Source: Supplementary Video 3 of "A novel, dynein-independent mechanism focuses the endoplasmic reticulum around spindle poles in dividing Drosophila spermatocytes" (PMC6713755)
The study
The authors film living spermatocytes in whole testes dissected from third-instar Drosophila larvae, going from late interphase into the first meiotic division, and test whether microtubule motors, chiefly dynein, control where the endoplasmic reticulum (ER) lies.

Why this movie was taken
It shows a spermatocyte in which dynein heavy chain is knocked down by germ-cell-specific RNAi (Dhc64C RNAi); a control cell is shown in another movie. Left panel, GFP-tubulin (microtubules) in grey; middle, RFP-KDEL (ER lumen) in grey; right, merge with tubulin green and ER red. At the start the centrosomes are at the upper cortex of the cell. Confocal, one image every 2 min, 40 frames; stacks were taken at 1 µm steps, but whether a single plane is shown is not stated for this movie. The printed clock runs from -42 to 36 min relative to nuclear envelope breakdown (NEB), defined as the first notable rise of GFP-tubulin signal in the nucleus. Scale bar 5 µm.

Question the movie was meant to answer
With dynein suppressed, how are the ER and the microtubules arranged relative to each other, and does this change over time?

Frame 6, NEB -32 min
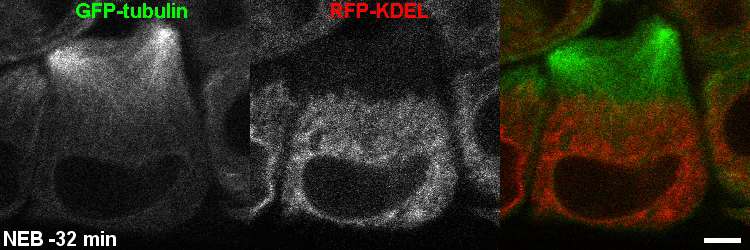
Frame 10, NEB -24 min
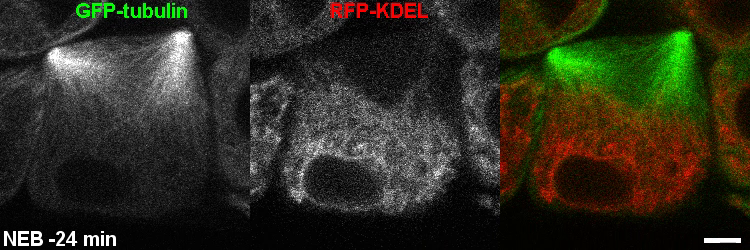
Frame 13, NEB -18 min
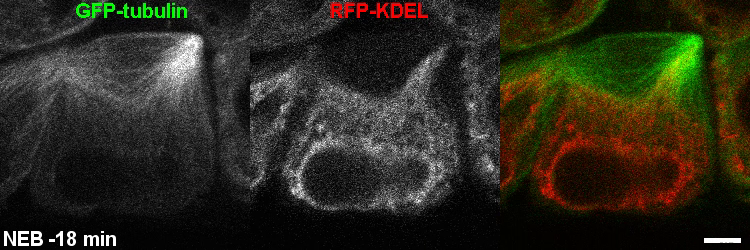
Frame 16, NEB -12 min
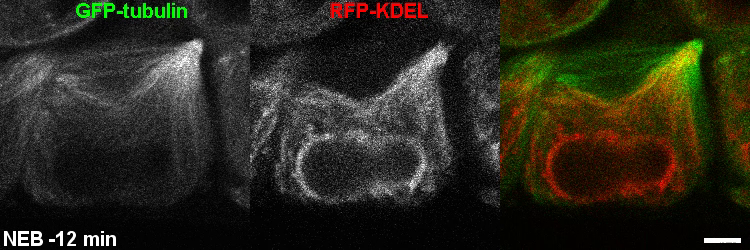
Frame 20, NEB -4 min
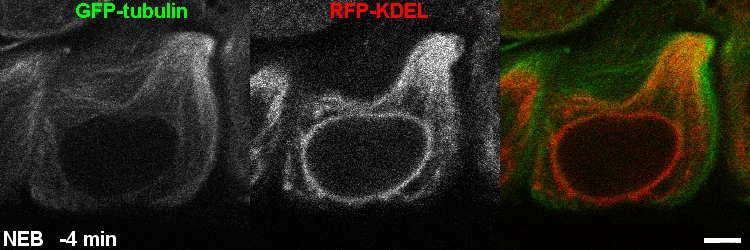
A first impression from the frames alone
ER switches from avoiding the asters to entering both within a few minutes, about 20 min before NEB and despite dynein knockdown. Seen: for about 14 min (-42 to -28) RFP-KDEL stops where the fans thin. It then starts into both asters between -26 and -22 min. One fan fills broadly on its inner side; a faint strand already runs most of the way up the other at -22 min. The asters are brightening at this time, so more microtubule does not mean more exclusion. The nucleus still excludes tubulin. Inference: a cell-cycle-timed change, such as release of a plus-end-directed ER motor, gain of a minus-end adaptor or kinesin-14 activity, lets ER engage microtubules. The dynein-dependent part would then be the interphase position rather than the late gathering.

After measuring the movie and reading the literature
ER suddenly enters asters despite dynein knockdown
In both filmed fly sperm-forming cells with dynein knocked down, the endoplasmic reticulum stays away from the microtubule asters until about 25 minutes before the nuclear envelope breaks down and then moves into them; this is real, but it is the source paper's own headline result.

What cannot be settled comes first: no movie or figure reports Cdk1 activity, dynein protein in spermatocytes, or a plus-end motor test. The trigger and the motor remain untested.

What is seen is clear. In a spermatocyte with dynein knocked down, two cortical centrosomes send microtubule fans toward the nucleus, and the ER sits around the nucleus leaving both fans empty. ER signal in the left fan then doubles from -28 to -22 min (23.8 to 47.4). In the right fan it rises from 24.3 at -28 to 39.5 at -22 and 134.5 at -8 min. The fans enlarge beforehand, and the band between them stays dark. The plane shifts just as entry begins and the left aster leaves the plane after -22, so the left side rests on three frames. The right fan keeps filling after the nuclear section recovers.

The second knockdown movie does the same: right-hand signal goes from 4-7 before -26 to 47 at -23 min, with the left following. That makes 2 of 2 knockdown cells. Neither of 2 control cells shows an empty start; in one, fan ER begins at 1.25 times cytoplasm and climbs to 2.13 by 0 min.

The reader's broad inference, that dynein sets the interphase position and something else does the late gathering, is the paper's title and abstract. Figure 2b marks the moving ER in this cell and Figure 2c plots it. Figure S5 gives five of five cells for Dhc alone, Dhc+ncd and Dhc+Klp61F, all empty at -40 min and at control level at +20 min. This speaks against kinesin-14, though ncd mRNA was only about halved. Colchicine blocks the movement in the example shown.

Some evidence loosens the timing. In the Dhc+ncd example ER is still mostly away from the centrosome at -20, in Figure 3b' it arrives near -8, and a NudE cell has a faint streak at -30. So the exact time varies between cells. GFP-cyclin B is already high at -33 min, so its accumulation is unlikely to set the moment; Cdk activation could.

Residual dynein stays the strongest rival: mRNA fell only to about 23%, and in HeLa CDK1 gathers RTN4 through dynein. Plus-end motor release is possible but untested.

Verdict: true, repeated, and already reported and plotted by the authors. Nothing substantial is left as new.

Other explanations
1. Residual dynein used at M entry, 0.25. For: mRNA falls only to about 23%, in whole larvae; CDK1-RTN4-Rab11 gathering in HeLa is dynein-dependent. Against: centrosomes never reach the nucleus, NudE RNAi looks alike (1 example cell), metaphase ratio equals control (5 of 5). Decisive test (stronger block) not available.
2. Kinesin-14 (ncd), 0.07. Against: Dhc+ncd 5 of 5 cells gather ER; ncdD alone is normal (1 example). For: ncd mRNA is still about 45%, and ncdD was not combined with Dhc RNAi.
3. Release of a plus-end ER motor as a contributor, 0.15. For: ratio 0.27, below cytoplasm. Against: release alone does not pull ER to 6-fold enrichment at centrosomes. Untested.
4. Non-motor linker plus tubulin flux, the paper's alternative, 0.25. Untested; REEPA reported dispensable, unpublished.
5. Focal-plane artefact, <0.03. The plane does shift, but the right fan keeps filling after it recovers, and Video 4 and the stack-based Fig 2c agree.
6. Passive overlap because asters grow into the ER, 0.05. The fan does enlarge first, but ER then exceeds cytoplasm at the cortical centrosome.

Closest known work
Nearest: PMC6713755 (source, opened in full): same cell, same event, plotted and named as the main finding; nothing of the finding is left as new except near-simultaneous entry at the two asters of one cell, and that is visible in its own videos. PMC4554919 (opened in passages): ER goes to centrosomal microtubules early in division in neuroblasts and spermatocytes; no dynein knockdown in the passages read. PMC13337110 (opened in passages): HeLa, CDK1 phosphorylation of RTN4 drives pericentrosomal gathering, but through dynein. PMC6932760 (not opened, search abstract only): microtubules needed for Drosophila Reticulon localisation in mitosis.

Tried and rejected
Nuclear area by threshold leaked into cytoplasm, so focus was judged by eye. Automatic Ana1 tracking in Video 4 jumped to neighbours (frames 18-20, 40-41, 52-53); fixed boxes replaced it, reliable on the right, poor on the left because the cell moves. Bleed-through rejected: RFP was lowest where GFP was brightest, and rose about fivefold while mask GFP changed little. Bleaching or rescaling rejected by the dark band between asters. Cytoplasm brightness also falls after -16, so ratios after that overstate fan gain; raw fan values rise too. Searches found no follow-up naming the linker (open papers only).

